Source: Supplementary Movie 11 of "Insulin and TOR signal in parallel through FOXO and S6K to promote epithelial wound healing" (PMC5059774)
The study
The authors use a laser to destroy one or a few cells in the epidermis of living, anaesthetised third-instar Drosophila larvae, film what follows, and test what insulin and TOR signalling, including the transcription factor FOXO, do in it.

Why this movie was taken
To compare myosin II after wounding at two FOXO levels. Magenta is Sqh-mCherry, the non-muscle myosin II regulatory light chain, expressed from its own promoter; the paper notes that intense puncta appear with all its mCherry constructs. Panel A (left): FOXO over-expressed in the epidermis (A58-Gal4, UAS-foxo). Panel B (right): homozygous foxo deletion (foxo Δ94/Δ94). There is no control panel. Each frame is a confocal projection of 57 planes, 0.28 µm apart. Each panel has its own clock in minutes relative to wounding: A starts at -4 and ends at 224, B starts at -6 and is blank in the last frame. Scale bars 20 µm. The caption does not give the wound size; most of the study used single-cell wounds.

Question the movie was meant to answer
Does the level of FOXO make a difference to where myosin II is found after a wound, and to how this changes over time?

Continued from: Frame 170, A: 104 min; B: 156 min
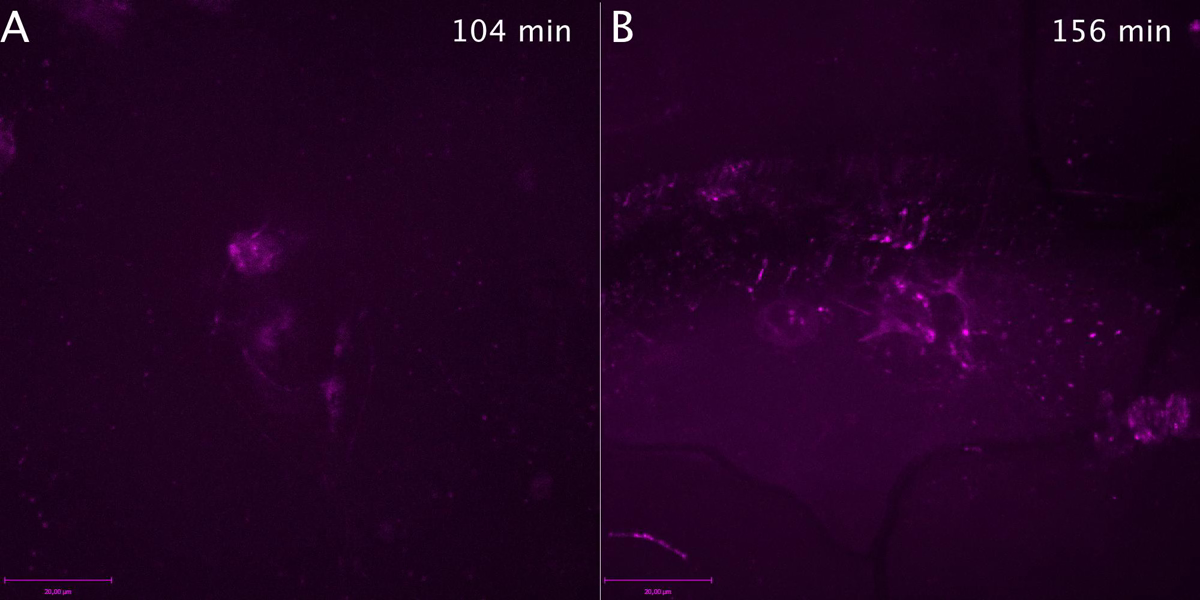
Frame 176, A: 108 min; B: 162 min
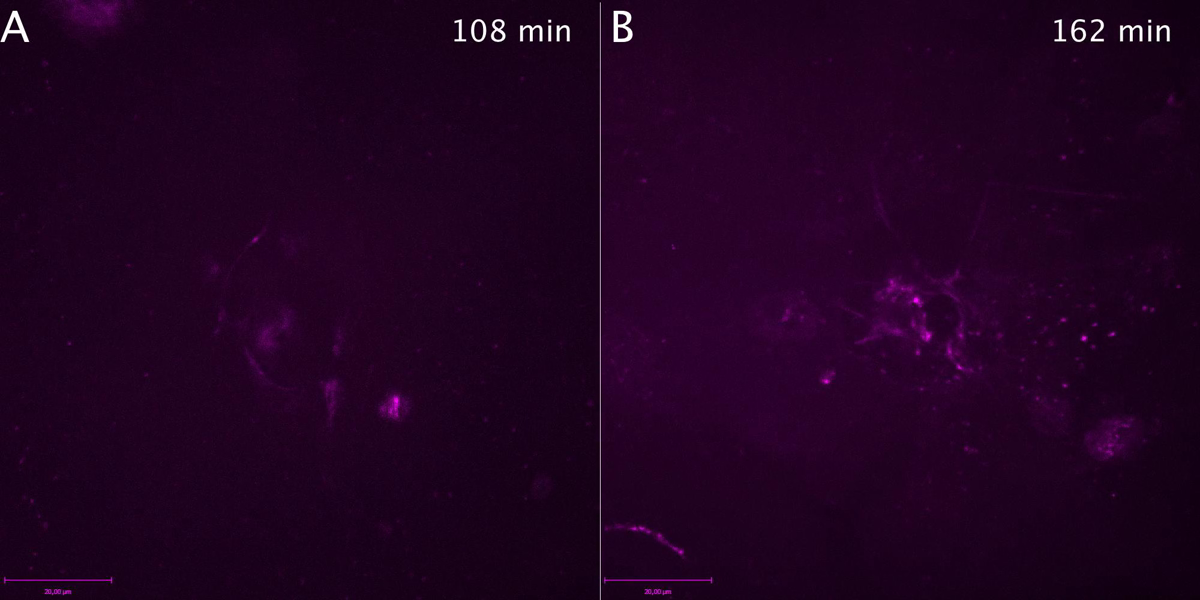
In the foxo mutant, the neighbours hold their myosin in the same compact network, about 22 µm across, around one clear opening roughly 6 by 8 µm. The surrounding streaks and dark seams have gone within 6 min, which supports the folding or movement suggested earlier. Faint, straight Sqh-mCherry lines again run toward the wound from neighbouring territory. They are probably cell borders pulled or reoriented toward the closing site: in the control wound, similar late myosin strands lie on E-cadherin-marked borders that radiate from the nearly closed gap. They suggest that the sheet around it is continuous. The opening itself has not measurably narrowed, so late covering is slow, or a lingering body or remnant occupies the spot.

In the FOXO-overexpressing epidermis, myosin appears only as thin arcs. The bright cell by the upper margin has left, exposing another arc. That upper arc continues the neighbours' outer line, which has moved inward steadily since 16 min and advances about another half micrometre here. It therefore marks the edge, and the wound is still closing with very little myosin. The lower arc and the strand on the opposite flank belong to the inner strand, which may be a cell front or target-cell remnant.

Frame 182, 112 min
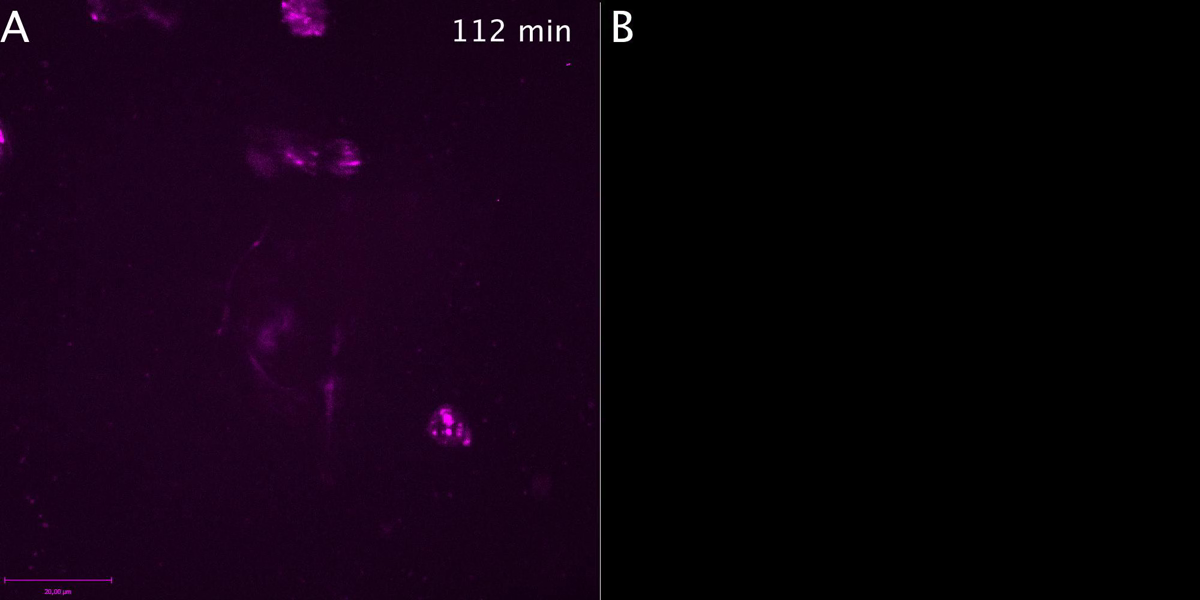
Neighbours in the FOXO-overexpressing epidermis show no renewed myosin assembly at 112 min. Sqh-mCherry persists only in the same thin arcs and a hazy central patch. The arc that marks the advancing edge moves in by roughly 0.5–1 µm in 4 min, so closing continues, while the haze and lower arc keep their places. A faint strand now runs outward from the lower flank, where a brighter patch had lain; it may be a neighbour's border.

Round, puncta-filled cells, probably hemocytes, have newly gathered above the wound, and another lies farther out, consistent with continued traffic.

The foxo mutant has no data here, but at 114 min its wound still held a dense myosin network. Across these two wounds, FOXO loss goes with earlier, stronger and longer-lasting wound myosin, and excess with late, patchy recruitment. The study's control wound also lost most of its ring myosin by about 120 min while still open, so late fading by itself need not reflect FOXO. Without replicates, and with possible differences in wound severity, reporter level and bleaching, this supports FOXO dependence but cannot establish it.

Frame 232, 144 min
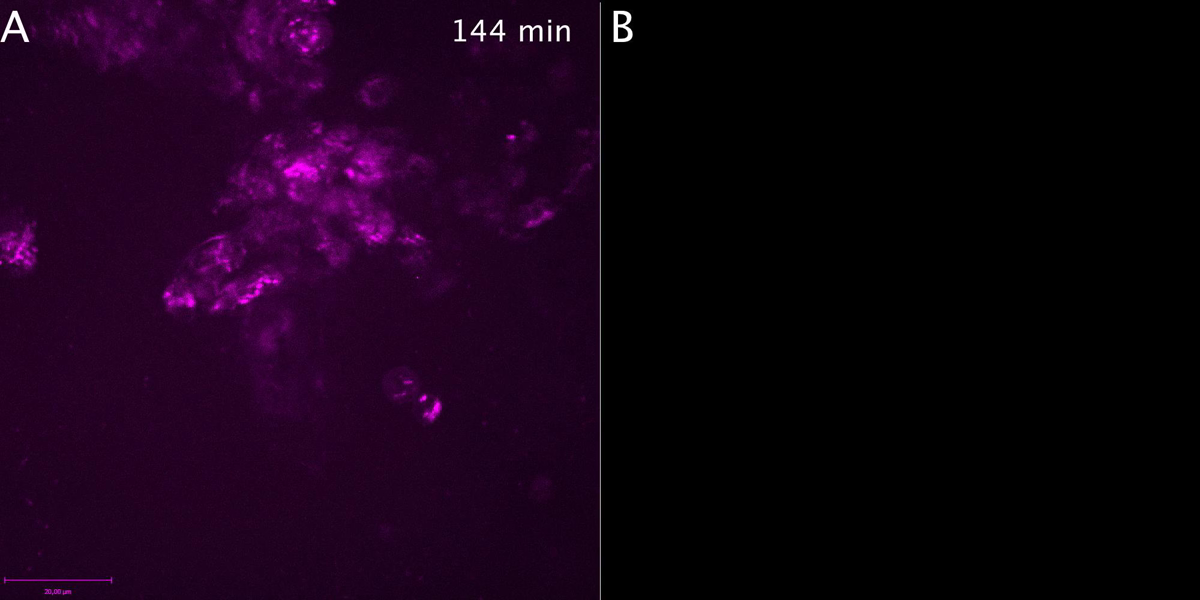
Neighbours in the FOXO-overexpressing epidermis are still closing the wound slowly, with very little myosin at the edge. Between 112 and 144 min, the faint Sqh-mCherry arc on one flank and the strand opposite creep steadily toward each other, from roughly 21 to 13 µm apart, while the central haze and lower arc stay put. The arc is the neighbours' edge, followed since recruitment began; the opposite strand belongs to the inner strand and could be a moving front or a shrinking remnant. The haze and lower arc could still be remnants. A weak cable may be enough to pull, or protrusions may do much of the work.

Round, puncta-filled cells, probably hemocytes, mass over the upper side by 120 min, clear by 128 min and return as a larger aggregate at 144 min, so most probably pool and pass beneath the sheet. Puncta recur by one flank from 116 to 136 min, perhaps marking an attached cell. The aggregate's strong signal is not a late epidermal cable, and it hides the upper part of the wound at 144 min.

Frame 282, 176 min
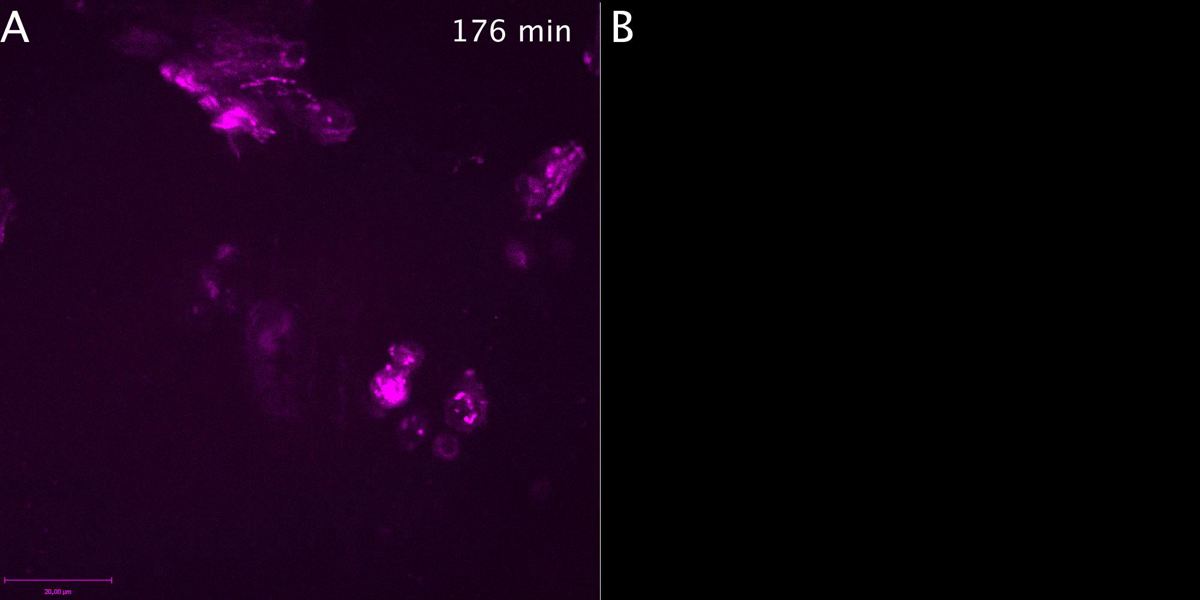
Neighbours in the FOXO-overexpressing epidermis do not rebuild a myosin cable, and their inward creep comes nearly to a halt. The faint line on the flank followed so far advances only about 1 µm between 144 and 176 min, against about 4 µm in the previous 32 min, and most of that is over by 160 min. Either the gap has sealed beneath the haze or closure has stalled; myosin alone cannot say which. Once the aggregate covering the upper side thins and clears by 160 min, it exposes no continuous Sqh-mCherry edge line beneath, which confirms that its strong signal was not edge myosin. It does expose a thin straight strand running outward from the upper end of the haze, perhaps a neighbour's border. The central haze holds its place, so it is fixed to the tissue, perhaps as a target-cell remnant or diffuse myosin at the closing site.

Almost all the strong signal now belongs to round, puncta-filled cells, probably hemocytes. Large masses arrive and disperse within 4–8 min, and a very bright body about 13 µm across appears only at 160 min, so movement beneath the sheet is more likely than local assembly. Puncta keep recurring at the upper flank but shift position, so they fit repeated or loosely attached visitors better than the single attached cell I suggested.

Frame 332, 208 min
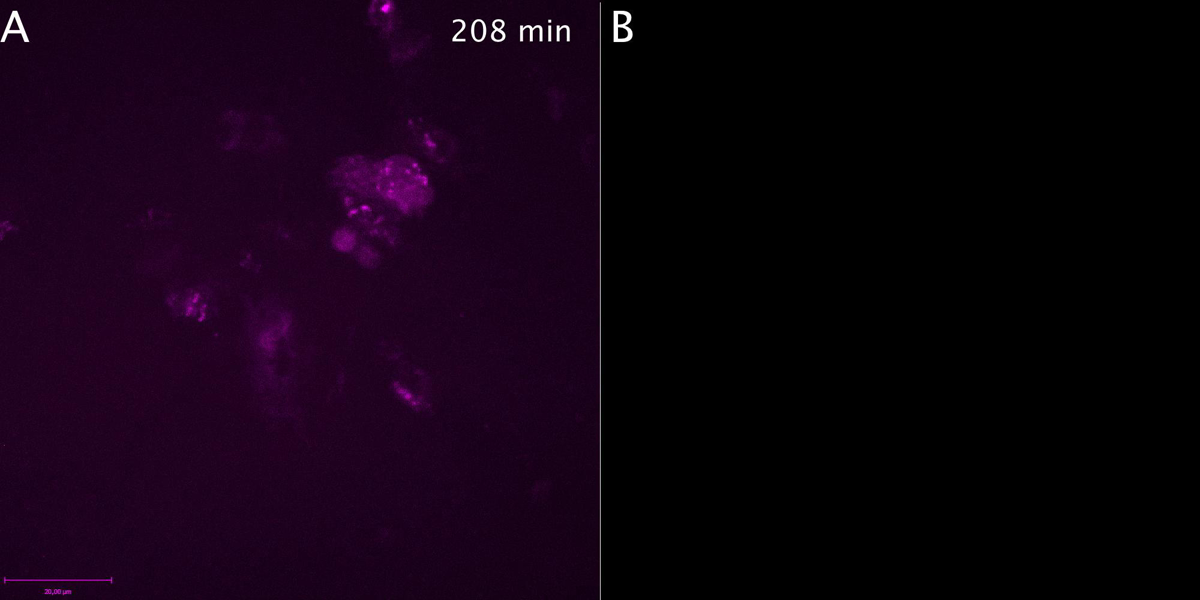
Neighbours in the FOXO-overexpressing epidermis show no renewed myosin recruitment or movement. The flank line that crept inward until about 150 min stays within about 1 µm from 176 to 208 min, and the central haze holds its place. The straight strand on the opposite flank also keeps its position, brightening at 180–200 min and fading by 208 min. It lies about 5 µm farther out than the strand followed earlier on that side, so it is probably a different structure, perhaps a neighbour's border, and not the advancing edge. Whether the gap has sealed, or closure has stalled with too little myosin, cannot be told without a marked cell edge.

Round, puncta-filled cells, probably hemocytes, again supply nearly all the bright Sqh-mCherry. A large wave passes at 180–184 min and thins by 192 min; a smaller cluster lies above the wound at 208 min. Their parallel streaks probably come from cells moving while the planes were collected, rather than from contractile fibres. Puncta nevertheless recur beside the upper flank throughout, with compact cells within a few micrometres of one another at 196 and 208 min. This favours a preferred docking site or a loosely tethered cell, perhaps at exposed matrix or debris.

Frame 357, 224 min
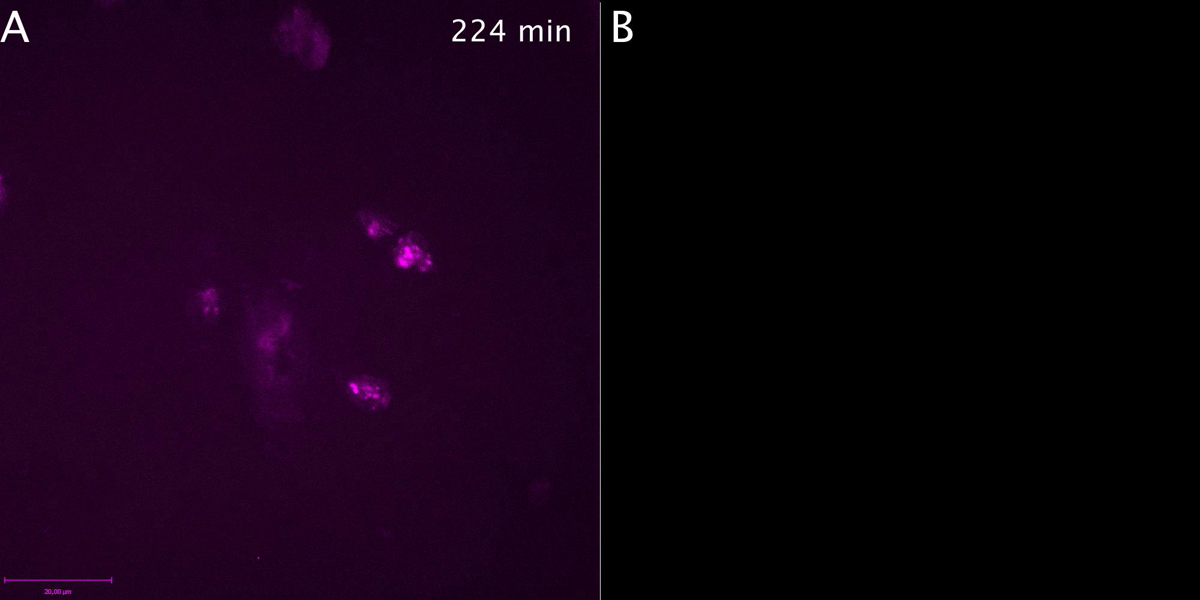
Neighbours in the FOXO-overexpressing epidermis end the recording without rebuilding a myosin cable. The central haze keeps its place and shape from 208 to 224 min, while the faint strand on its far flank can no longer be made out, so Sqh-mCherry shows neither further creep nor a sealed edge. Weak late myosin could mean finished closure or a stall.

Probable hemocytes still dominate the signal. One wave crosses above the wound at 212 min, some drawn into long streaks, and another passes farther out at 220 min before clearing by 224 min. A compact, puncta-filled cell beside the upper flank stays within about 2 µm from 216 to 224 min while others pass, strengthening the case for attachment there; another near the opposite flank drifts several micrometres, so it is at most loosely held.

Overall, excess FOXO goes with late, sparse edge myosin and FOXO loss with an early, strong ring that becomes a lasting network, but one unmatched wound each cannot establish cause.

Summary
Epidermal neighbours of a lost cell pull on their edge with actomyosin, and in earlier work they also extend protrusions. Before wounding, both sheets held little Sqh-mCherry at junctions. In the foxo mutant, neighbours marked their borders by 6 min and formed a rounded, nearly closed ring by 18 min. It shrank from about 40 to 35 µm by 30 min, then closed more slowly but steadily, to 32 µm at 42 min and 29 µm at 60 min. From 54–60 min it broke into a network that spread into the gap, leaving two small openings at 114 min and one at 162 min.

With excess FOXO, a thin, angular, incomplete outline appeared at 16 min and sharpened by 28 min. It crept inward from the start and sped up as its myosin faded: its width was about 40 µm at 20 min, 38 at 48, 34 at 76 and 28 at 100 min. From about 36 min an inner strand peeled off and moved ahead of it. Part of the edge could be followed until it stopped near 150 min, and no cable returned by 224 min. Closure was not confirmed in either wound. Probable hemocytes passed through both.

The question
Partly. The two FOXO levels go with clear differences in myosin. Without FOXO, wound-edge myosin came early and strongly, rounded the edge, then became a lasting network (B: 18, 42, 60, 114 min). With excess FOXO it came late, stayed thin, left one side almost bare, and faded without forming a network (A: 12, 20, 28, 76, 104 min). Timing alone does not explain this, since A at 28 min has about half the edge signal of B at 18 min. The study's control single-cell wound (Supplementary Movie 2) lies between: patchy border myosin at 6 min, a nearly continuous thin ring by 9–12 min, mostly faded by 120 min. Over the 30 min or so after each ring was clear, the enclosed area fell by about 40% in the mutant, 12% in the control and 7% with excess FOXO. This fits FOXO restraining edge myosin. But there is one wound each, baselines, reporter display and possibly wound severity differ, and bleaching complicates late frames, so it supports a FOXO effect without establishing cause.

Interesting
1. With excess FOXO, the edge moved faster as its myosin faded, one side recruited almost none, and an inner strand ran up to 7 µm ahead. Neighbours may recruit independently and protrusions may drive advance; in apoptotic extrusion, neighbours combine protrusions with discontinuous cables (PMC7810754). The movement is fairly certain, the mechanism is not, and the strand could be the dead cell's shrinking remnant. Test: image actin and membrane with the dead cell separately marked, cut edge segments by laser, and change FOXO in single neighbours.

2. In the mutant, the ring became a network across the gap rather than closing to a point, without slowing as the cable broke up (42–60 min). This could be a switch from cable to spreading cells, or myosin in debris or hemocytes. The change is clear, its source uncertain. Test: label epidermal membranes and hemocytes separately, and express tagged Sqh only in epidermis.

3. Round, puncta-filled cells arrived in waves, and at least one held its place beside the excess-FOXO wound from 216 to 224 min. They are probably hemocytes, which in larvae stick to wounds they meet by chance (PMC8728012); identity is fairly likely, docking tentative. Test: use a hemocyte marker with faster imaging, then ablate hemocytes and measure edge myosin and closure.

